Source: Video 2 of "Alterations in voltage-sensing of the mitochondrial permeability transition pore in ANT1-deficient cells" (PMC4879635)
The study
The authors load cells with calcium or treat them with an oxidant, film the mitochondria, and test whether the inner-membrane carrier ANT1 affects the permeability transition at different energy states. They use skin fibroblasts from a patient lacking ANT1, her heterozygous mother and healthy donors, plus C2C12 cells.

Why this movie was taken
It is one of a set showing the imaging assay under different metabolic conditions. From the order in the text, it is probably a control human fibroblast without glucose, with 2-deoxyglucose (2 mM) and cyanide (NaCN, 5 mM), given the calcium ionophore calcimycin (2 µM) in magnesium-free medium; the file has no label, so the exact condition and cell type are unsure. The single grey channel is probably mito-DsRed2, a fluorescent protein in mitochondria. Widefield imaging at 34 °C; the methods give 16-plane stacks, projected for analysis, at 0.1 µm per pixel (field about 51 µm if unscaled). Experiments ran up to 4 h; the frame interval and moment of drug addition are not given.

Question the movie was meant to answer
Does mitochondrial shape change after calcimycin under this condition, and if so, when and where in the cell?

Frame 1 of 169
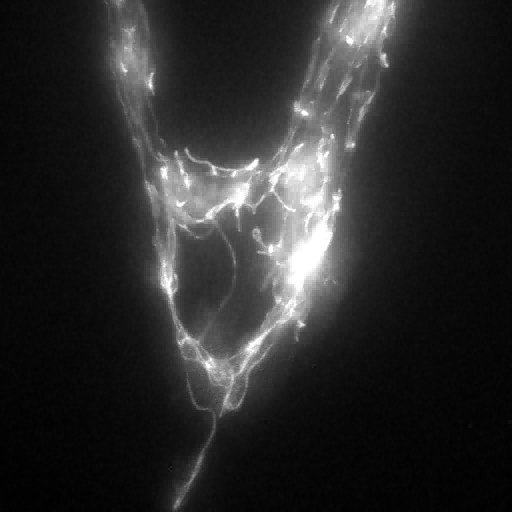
Mitochondria fill this cell, or possibly neighbouring cells, probably human fibroblast, and the signal is probably mito-DsRed2 marking their matrix. Normally respiration pumps protons across the inner membrane to make ATP, while fusion, fission and transport along microtubules keep the mitochondria as long tubules.

The experiment challenges that inner-membrane barrier. Calcimycin exchanges calcium for protons across membranes and can load the matrix with calcium. In other work, enough matrix calcium opens the permeability transition pore, so solutes and water enter and tubules round up or fragment. If the presumed condition is right, cyanide blocks respiration and 2-deoxyglucose blocks glycolysis, leaving little ATP and a weak potential to drive calcium in. Omitting magnesium removes a competitor for the ionophore and a known pore inhibitor.

At this moment most resolvable mitochondria are still tubular: slender, sometimes branched filaments follow the cell's arms, one runs far down the narrow tail, and another arches across the dark central area, which could be the nucleus or a gap between processes. Short, thick rods and one curled end already exist, so shape is not uniform at the start. The saturated mass is probably densely stacked mitochondria, whose shape cannot be read. No widespread swelling or fragmentation is evident, although drug may already be present.

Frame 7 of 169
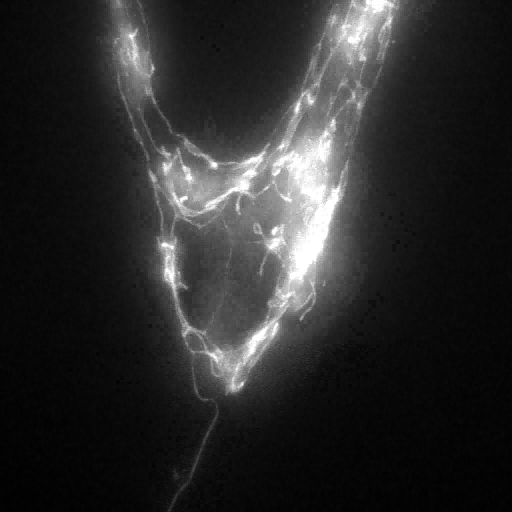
The mitochondria are still remodelling as a connected, mobile network, with no sign that the permeability transition has reshaped them. Beside the dense mass, a small cluster bearing the curled end sends out a fine side thread that reaches toward the arching tubule, retracts and reappears, and by now it also has a longer branch pointing toward the tail. The arching tubule bends where the thread meets it, so the two may be attached or share a microtubule track.

Such thin extensions are probably pulled out by microtubule motors, which need ATP. If so, either the inhibitors have not yet emptied the ATP pool or they are not yet present. Passive movement of the cytoplasm could explain some shifts, but less easily the repeated, directed outgrowth.

In the upper arms, long thin filaments are now clearer among the thick rods, and the tail still holds a slender tubule, though a change of focus may contribute. The curled end keeps its ring shape throughout, so it is not a new swelling response.

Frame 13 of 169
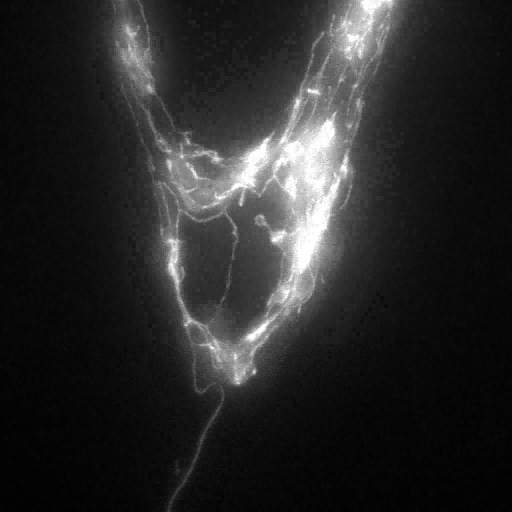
The network is still tubular and shows no permeability-transition swelling, but the cell itself is shortening. Since the start, the tail base has drawn about 2 µm toward the cell body (if the scale is unchanged), while the upper arms have moved much less. Contraction or loosening adhesion could do this, and it stretches the slender tubule that runs from the tail base into the tail.

Beside the dense mass, the cluster gathers into a compact clump between frames 8 and 9, with the ring left on a short stalk. Its side thread is no longer visible, and its tailward branch has either retracted or swung against the mass, where a faint strand now lies. The arching tubule keeps its bend without the thread, which weakens the idea that the two were attached. It now stands out as one continuous, slightly uneven filament, but the surrounding haze drops at the same moment, so much of this is probably refocusing rather than growth.

From frame 10 the cluster and this tubule hold their forms, and mitochondria across the cell change shape less from frame to frame than in the first few frames, although finer filaments in the upper band keep rearranging. Motor-driven remodelling is therefore slowing; falling ATP is one possible reason, settling after handling another.

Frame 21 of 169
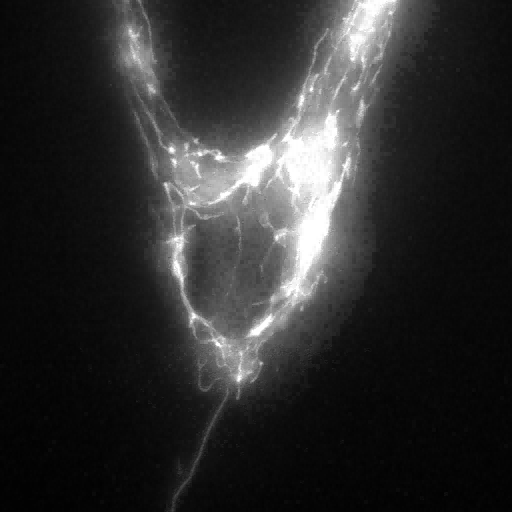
The mitochondria still extend and retract fine branches, but more slowly than at the start, and the tail tubule appears to lose a connection. Until about frame 14 it was continuous with a curved filament at the tail base; the link thins and is gone by about frame 19, leaving the curved filament with a free end. The tail base has kept drawing toward the cell body, so tension may have helped fission here, although a thin link that left focus would look similar. Beside the tubule, a short strand grows out of the tail base from about frame 17.

A thin filament emerges from the lower end of the dense mass around frame 16, reaches into the dark central area, then partly shortens but persists. The cluster bearing the ring sends a tailward branch out again by frame 20. If microtubule motors pull these out, some ATP probably remains.

The arching tubule joined the upper band until about frame 20; now a small gap separates it from a strand with a free end. It also fades as haze rises around the cell, so part of it may simply have left focus.

In the upper band, some mitochondria look like short pieces and bright dots, perhaps local fragmentation. Elsewhere long tubules persist, and the ring is not clearly enlarged, so there is still no widespread swelling of the kind expected from the permeability transition.

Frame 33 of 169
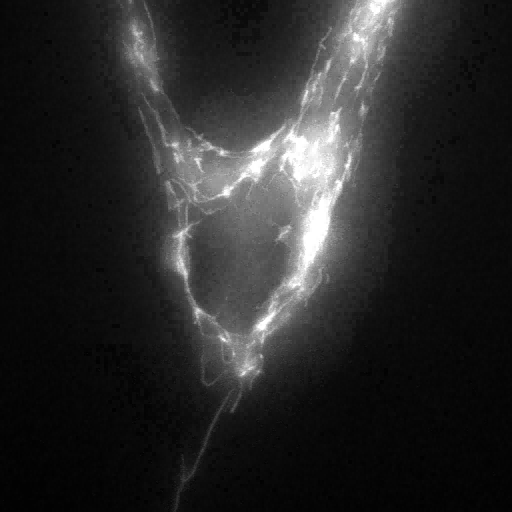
The mitochondria are still remodelling as thin tubules, with no clear swelling from the permeability transition. A filament at the lower end of the dense mass curls toward the tail around frames 25 to 29, then draws back or merges with its neighbours. The cluster also sends out another tailward branch near frame 29 and loses it by frame 33, ending as a compact, spiky body. The short strand that grew from the tail base now runs alongside the near end of the tail tubule, while the curved filament beside it keeps its free end and does not rejoin the tubule. Continued motor activity, and so some remaining ATP, probably explains the branch movements.

The arching tubule fades along its length and is nearly gone by about frame 27, as is the ring. Without visible shortening or beading, loss of focus is more likely than fragmentation, and for now the ring cannot be used to judge swelling.

In the upper band, thin continuous strands now link several of the bright pieces, which weakens my suggestion of local fragmentation there.

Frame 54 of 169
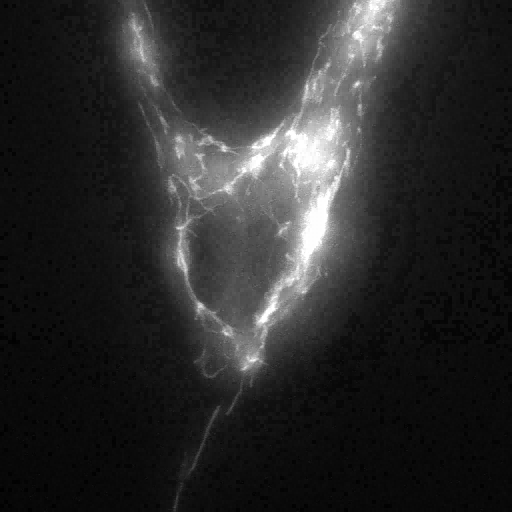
The mitochondria keep their slender form and go on rearranging more and more slowly, with no collective swelling to indicate a permeability transition. In the tail, the long tubule's near end withdraws tailward by about 1.5 µm, mostly between frames 39 and 43, and then holds; the short strand from the tail base barely changes, so the two now overlap far less. The tubule probably slid or shortened along the tail's microtubules. Fission is possible, but no break was seen. The tail base itself, which had been drawing toward the cell body, has nearly stopped.

The arching tubule and a small loop reappear together across the dark central area at frame 42 and mostly fade by frame 54. They return to the places where the arching tubule and the ring were lost, in the single frame when haze drops, so both had probably left focus rather than fragmented, and the loop is probably the same ring. They also favour cytoplasm above or below a nucleus over an empty gap.

The spiky cluster now has a thin thread toward the upper band, ending near that loop. A few pieces in the upper arm look shorter, but haze makes local fragmentation uncertain.

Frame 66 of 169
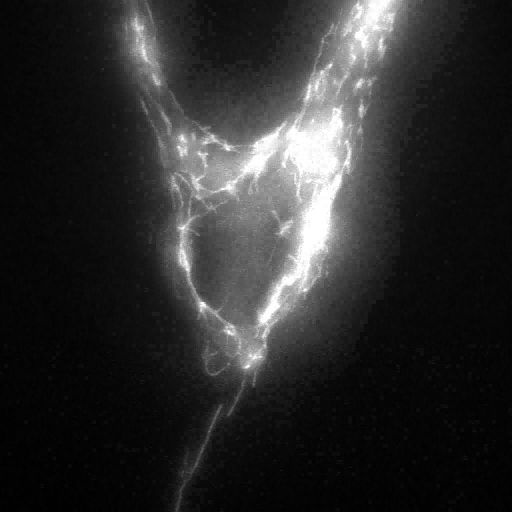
The mitochondria have become quieter but remain thin tubules, so the inner membrane still shows no sign of the widespread swelling expected from a permeability transition. In the tail, the long tubule and the strand above it keep almost the same overlap and gap, so the sliding or shortening seen earlier has paused. The spiky cluster stays in place, and its thread toward the upper band fades until only a short branch remains. Across the cell from it, fine filaments between the upper band and the cell's side still shift and now appear to cross or join, as does the loop near the base of the tail.

Motion has therefore slowed without stopping. Falling ATP for microtubule motors is one possible cause, but an ordinary pause would look the same.

The dense mass and upper band look thicker by frame 66, but the surrounding haze brightens with them while isolated filaments stay slender. Saturation or a signal-scaling change explains this better than matrix swelling.

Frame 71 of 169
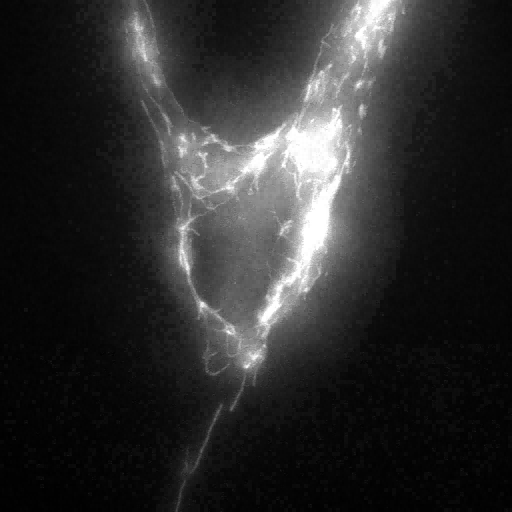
The mitochondria remain thin and mostly anchored in place, with only slight local bending and still no collective swelling to suggest a permeability transition. The lower part of the dense mass keeps the wavy, jagged outline it already had by frame 58, so its bundled tubules are not newly buckling. It stays as thick as at frame 66, while haze and signal across the cell crest near frame 69 and begin to fall. Similar crests came near frames 25 and 47, so the whole field brightens about every 22 frames; such regularity points to the imaging rather than to matrix swelling.

The tail mitochondria hardly shift: the strand and the long tubule keep their gap, and the tubule bends at a kink partway along, close to a short side strand. Local tension or motor pull could hold this bend, and no clear break shows that the tubule has divided. The spiky cluster stays put with a fainter branch.

In the upper arm beside the dense mass, a few mitochondria stand out as short, separate rods. These could be local fragments, but their faint connections may simply have left focus.

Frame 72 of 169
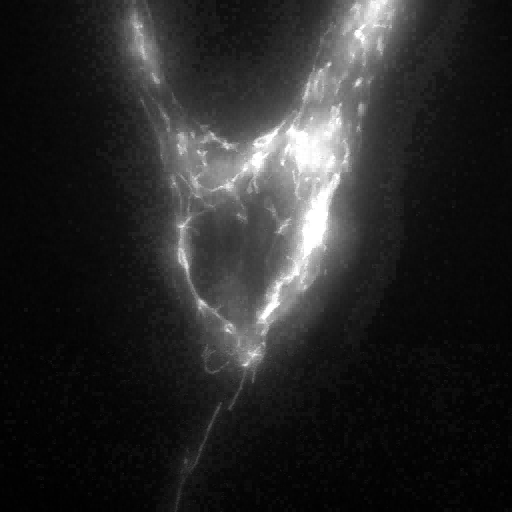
The mitochondria keep the shapes they had at frame 71; their blunter, less connected look does not mark the start of fragmentation. Haze drops and fine detail blurs across the whole cell in a single step, and structures from another depth return at the same moment, as they did at frame 42: the blunt stub of the arching tubule stands out below the upper band, and a faint loop shows again beside the spiky cluster. A shift in focus explains this better than calcium-driven fission or swelling.

The details that seem abnormal are also older. The gap between the upper strand and the thick bundle was open by about frame 58, the looped branch hanging below the band was there by frame 54, and the tiny ring where the side tubule meets the tail base can be seen by frame 66. Rings and gaps that last this long without spreading suggest ordinary looping and local breaks.

The tail tubule and its neighbouring strand stay long and slender, with the same kink. The inner membrane therefore still shows no sign of a permeability transition.

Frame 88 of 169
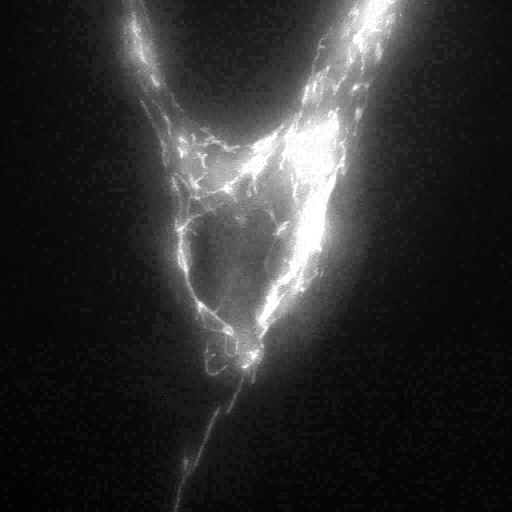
The mitochondria remain a network of slender tubules, and sharper detail from frame 75 shows that nothing fragmented at frame 72: fine links between the upper band and the cell's side are clear again and persist. The stub of the arching tubule and the loop beside the spiky cluster are distinct for several frames, neither visibly larger than before, then fade as haze returns. The upper strand still ends short of the thick bundle, so that older gap has not closed by fusion.

At the tail base, the tiny ring is no longer distinct. A fine filament now runs beside the lower side tubule, and another curves down from its end, next to the older loop. This favours bending or branching of thin tubules over a swollen matrix, though slight refocusing may reveal some of it.

The spiky cluster and tail mitochondria barely move, so the quiet phase continues. The dense mass broadens from about frame 83, but the haze brightens with it while neighbouring filaments stay thin, so saturation is likelier than permeability-transition swelling.

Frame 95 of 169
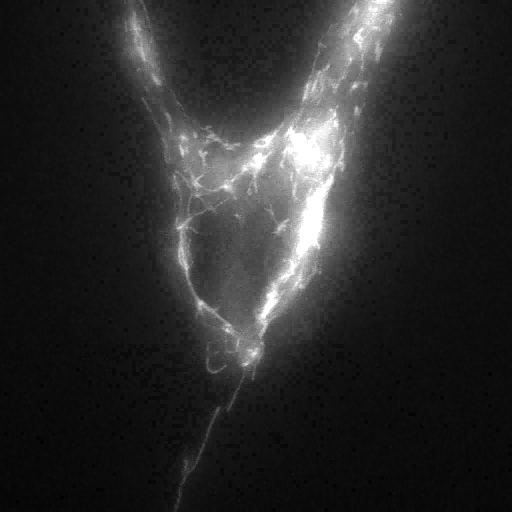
The mitochondria keep their slender, linked form, and the dense mass now shows that its earlier broadening was not matrix swelling. From about frame 91 its saturated area shrinks into an upper knot and a lower bundle, with finer edges exposed, while tubules across the cell also dim. This is the fourth such rise and fall, about 22 frames apart, so a repeating change in focus or illumination explains it; bleaching would not recover, and swelling would not keep reversing across the whole field.

A tiny ring stands out in the upper band by frame 93, and a short branch hanging below the band ends in a small loop. In other cells, depolarised mitochondria can look ring-shaped within minutes (PMC5762872), but here the ring was already visible around frames 58 to 63 and 72 to 79, when glare was low, and the looped branch by frame 54. They are long-lived shapes, not a new stress response.

The spiky cluster, its neighbouring strand and the tail mitochondria hold their places. At the tail base the older curved loop remains, while the fine filaments beside it fade. The quiet phase continues, without collective rounding or fragmentation to suggest a permeability transition.

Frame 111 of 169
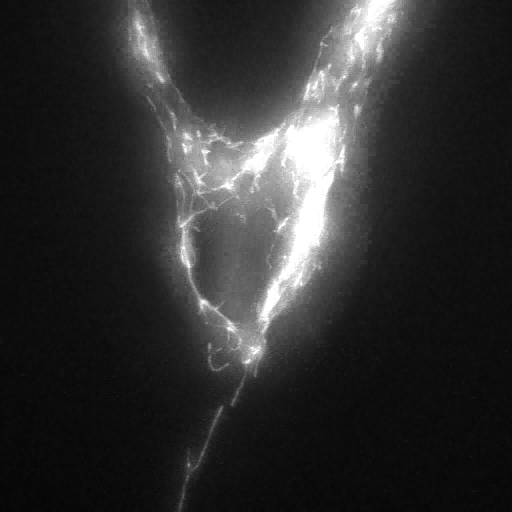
The mitochondria stay in the quiet phase, thin and linked across most of the cell, with the first small local changes near the tail. A compact bright bead appears at the kink of the tail tubule from about frame 104 and stays there, and the free tip of the curved filament at the tail base becomes a blunt, brighter rod by about frame 103. Matrix may be gathering locally at these points, or the bead may mark where the side strand meets the tubule; one or two spots cannot separate early rounding from ordinary geometry. The gap between the two tail mitochondria persists, so neither visible fusion nor further sliding has occurred there.

Elsewhere, junctions in the upper band and the spiky cluster hold their arrangement, and the two strands that form a narrow hairpin between the band and the cell's side keep the shape they have had since at least frame 54. The ring in the upper band sinks into glare as signal rises again, which says nothing about its shape.

The dense mass broadens with this fifth rise in haze and signal, yet isolated tubules remain slender. This reversible pattern fits saturation better than a permeability transition, although swelling hidden inside the mass cannot be excluded.

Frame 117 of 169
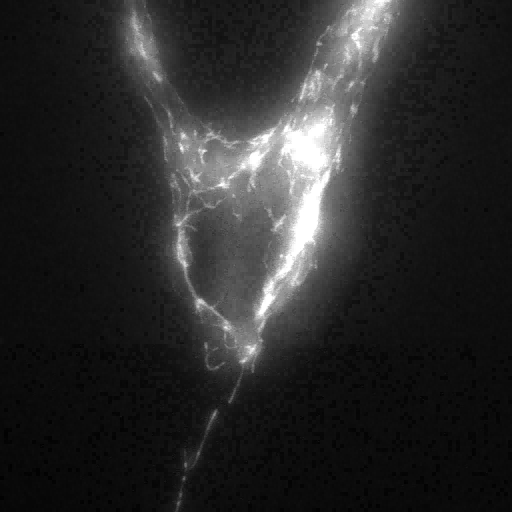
The tail tubule is beginning to bead, the first local shape change that may lead toward fragmentation. Since about frame 113 more bright spots have appeared along it beyond the kink, each staying in place, and by frame 117 at least three are separated by dim stretches; its near end brightens too. The brightest spots stand out about 1.7 times more than at frame 108 while signal falls across the cell, so dimming cannot explain them: matrix is probably collecting into beads as the tubule narrows between them. In other cells, calcium entry can make mitochondria pearl like this within seconds, sometimes reversibly and without the usual fission machinery (PMC13627768), and fibroblast mitochondria whose fission is restricted can also pearl under strong light (PMC11853634). Beading therefore does not show that the permeability pore has opened. The tubule's near end has also drawn back slightly, so the gap to the upper strand is wider.

The rest of the mitochondria hold their slender, linked form. As signal falls from about frame 114, the dense mass's saturated area again shrinks back to an upper knot and a lower bundle, which makes hidden swelling there less likely, though the knot's core remains unreadable. The spiky cluster, the hairpin strands and the junctions of the upper band keep their arrangement.

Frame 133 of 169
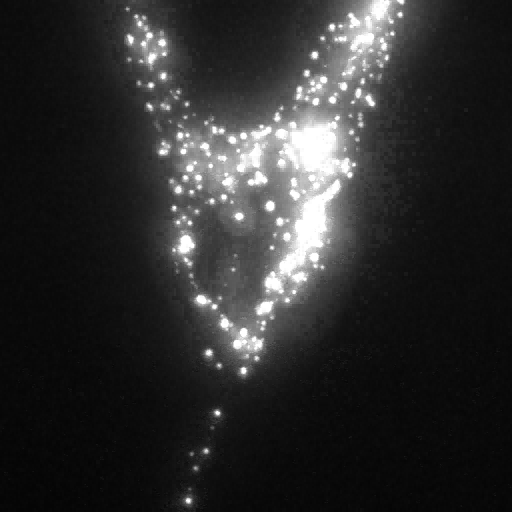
The mitochondrial network collapses into separate spheres across the whole cell, the first cell-wide change here that fits a permeability transition. The tail gives clear warning: its beads brighten steadily through frame 130 while the stretches between them thin, and a few bright dots then appear in an upper arm and the dark central area. The rest follows fast, with round bodies roughly doubling at frame 131 and reaching more than three times the frame-130 number by 132 and 133. The upper band starts to round by 131; the curved filament at the tail base becomes beads by 132 and the short tail strand rounds by 133. In the tail a thread still links the beads at 131 but not at 132, and the spheres sit where the beads were, so the tubule pearled and then divided.

Calcium-loaded matrices may have taken up water, but a tubule dividing at constant volume also gives bodies wider than itself, so width alone does not prove swelling. The mito-DsRed2 signal stays in the spheres and haze between them does not rise; the pore passes only solutes below about 1.5 kDa (PMC8688924), so most inner membranes have probably not ruptured. Calcium-driven fission, which another ionophore speeds about fourfold in other cells (PMC4755738), remains possible.

The spread of rounding over a few frames suggests a shared threshold or recent calcimycin addition. The dense bundle is lumpier, but its core remains unreadable.

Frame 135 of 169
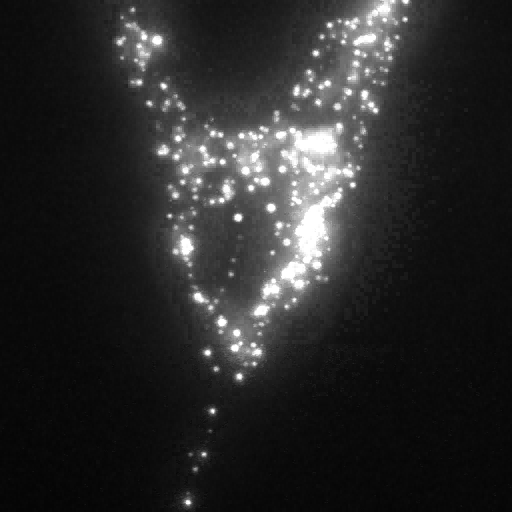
The mitochondria stay as separate spheres, and the dense bundle is now joining them, while the upper knot is still a broad block. The upper end of the dense bundle is a smooth rod at frame 133, looks uneven at 134, and is a row of beads by 135, with rounded pieces also exposed along its lower margin. Either its packed tubules fragmented slightly later than the rest, or falling haze is revealing beads that had already formed; the change in outline favours at least some real breakup.

Elsewhere, most spheres keep their size, including the two isolated ones in the dark central area, so most rounding was probably complete by frame 133. One sphere in an upper arm does look larger from frame 134, perhaps through further swelling, or overlap or focus. The tail row barely moves, and no tubules re-form. The mito-DsRed2 signal remains confined to the spheres, giving no sign of widespread inner-membrane rupture. This lasting shape fits a permeability transition, but does not exclude calcium-driven fission.

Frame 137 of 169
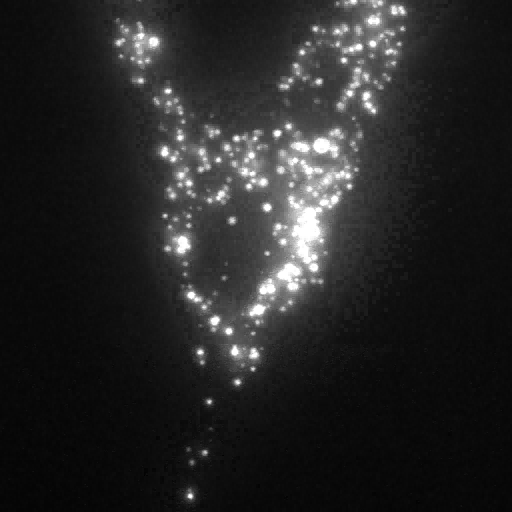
The densest remaining mitochondria are still breaking up and rounding, so the collapse runs later in packed regions. The upper knot, still a broad block at frame 135, resolves by 137 into one very large sphere beside smaller pieces. An elongated body in the neighbouring upper arm likewise separates into round ones. Falling haze helps expose these shapes, but the change in outline favours real rounding. The large sphere could be a thick mitochondrion swelling, or several overlapping; its saturated signal exaggerates its width.

In the same arm, spheres along the inner edge shift outward and a clear space opens between them and the others, while the gap to the upper band widens. Swelling cytoplasm, a growing vacuole or lost cytoskeletal anchoring could do this. Elsewhere the spheres drift slightly without re-forming tubules, and mito-DsRed2 stays inside them. The persistent rounding remains consistent with a permeability transition.

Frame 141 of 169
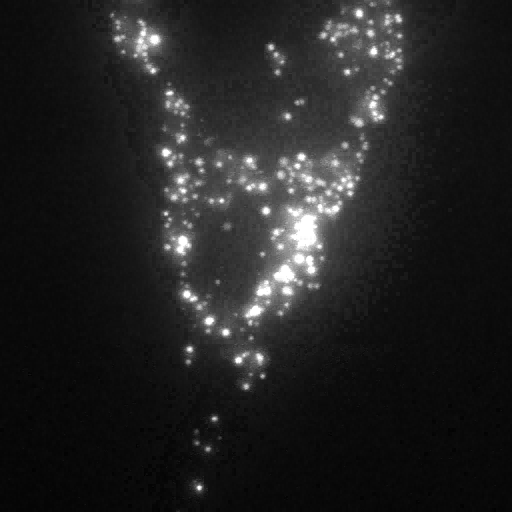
The mitochondria stay round, but the cytoplasm holding them is now being reorganised, so the injury probably extends beyond them. The clear space in the upper arm widens each frame: spheres on its inner edge separate into a small isolated group, while the remaining spheres crowd toward the arm's outer side and the upper band recedes from the space along a smoother margin. Spheres near the tail base form an arc, and those in the tail shift into an open loop. An expanding bleb, a vacuole or swelling cytoplasm could push them aside, perhaps because ATP-starved ion pumps and a weakened cytoskeleton no longer control volume; without a membrane marker, this remains a guess.

The very large sphere I described at frame 137 turns irregular and then disperses into dimmer pieces, so it was probably overlapping mitochondria, not one swollen organelle. Diffuse patches in the upper band may be defocused spheres or some matrix protein escaping. Most mito-DsRed2 remains in discrete spheres, and no tubules re-form.

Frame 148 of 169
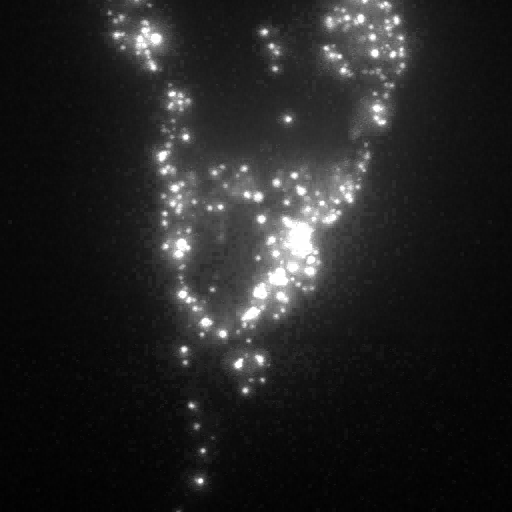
The mitochondria remain rounded while the cytoplasm around them keeps shifting, now more slowly. The upper band draws nearly 1 µm toward the tail over these frames and the adjoining knot about half as far, and the band's margin beside the dark space recedes further, while spheres along the opposite side of the cell barely move. A growing bleb or vacuole, or contraction of poorly anchored cytoplasm, could cause this. The clear space in the upper arm has nearly stopped widening, and the remaining spheres there outline a rounded compartment, consistent with swollen cytoplasm.

In the tail, the open loop persists until frame 147, then becomes a loose row by 148, with its uppermost sphere moving toward the tail base. The spheres are thus still loosely held, perhaps moved by a shape change in the tail.

The upper band shows fewer distinct spheres and more diffuse signal, and a rounded patch at the arm's base fades into a smear. Some matrices may be leaking mito-DsRed2, but haze also rises across the cell, so defocus is equally plausible. Most spheres keep their label, and none re-form tubules.

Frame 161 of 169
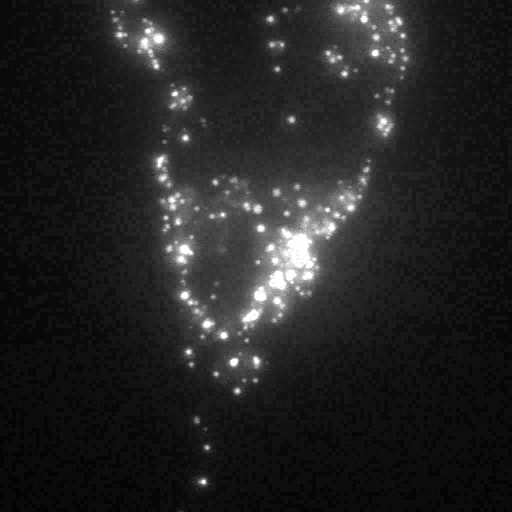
The mitochondria stay as separate spheres while the cytoplasm carrying them settles. The upper band and knot draw a little farther toward the tail, but this slows and has nearly stopped by about frame 157, with the tail base shifting only slightly, as though contraction or outside pressure is running out.

Along the cell's processes, spheres increasingly gather into rounded groups. The cluster at the upper arm's base tightens into a rosette, and those below the tail base spread around a faint round patch. In the arm, the inner group becomes more isolated. In other cells, ATP loss lets sodium and water enter and the membrane bleb (PMC3513597), and calcium overload can dismantle microtubules; either could gather the spheres here, but no membrane is labelled.

The uppermost sphere of the tail row does not disappear: it travels nearly 3 µm up the tail between frames 148 and 153 and comes to rest among the spheres below the tail base, while the rest of the row stays behind. A current of cytoplasm or a recoiling strand could carry it; active transport seems less likely in a cell this injured. The smear at the arm's base disappears, so it cannot establish matrix leakage. Most spheres retain mito-DsRed2 and none re-form tubules, consistent with lasting injury, though recovery was not tested.

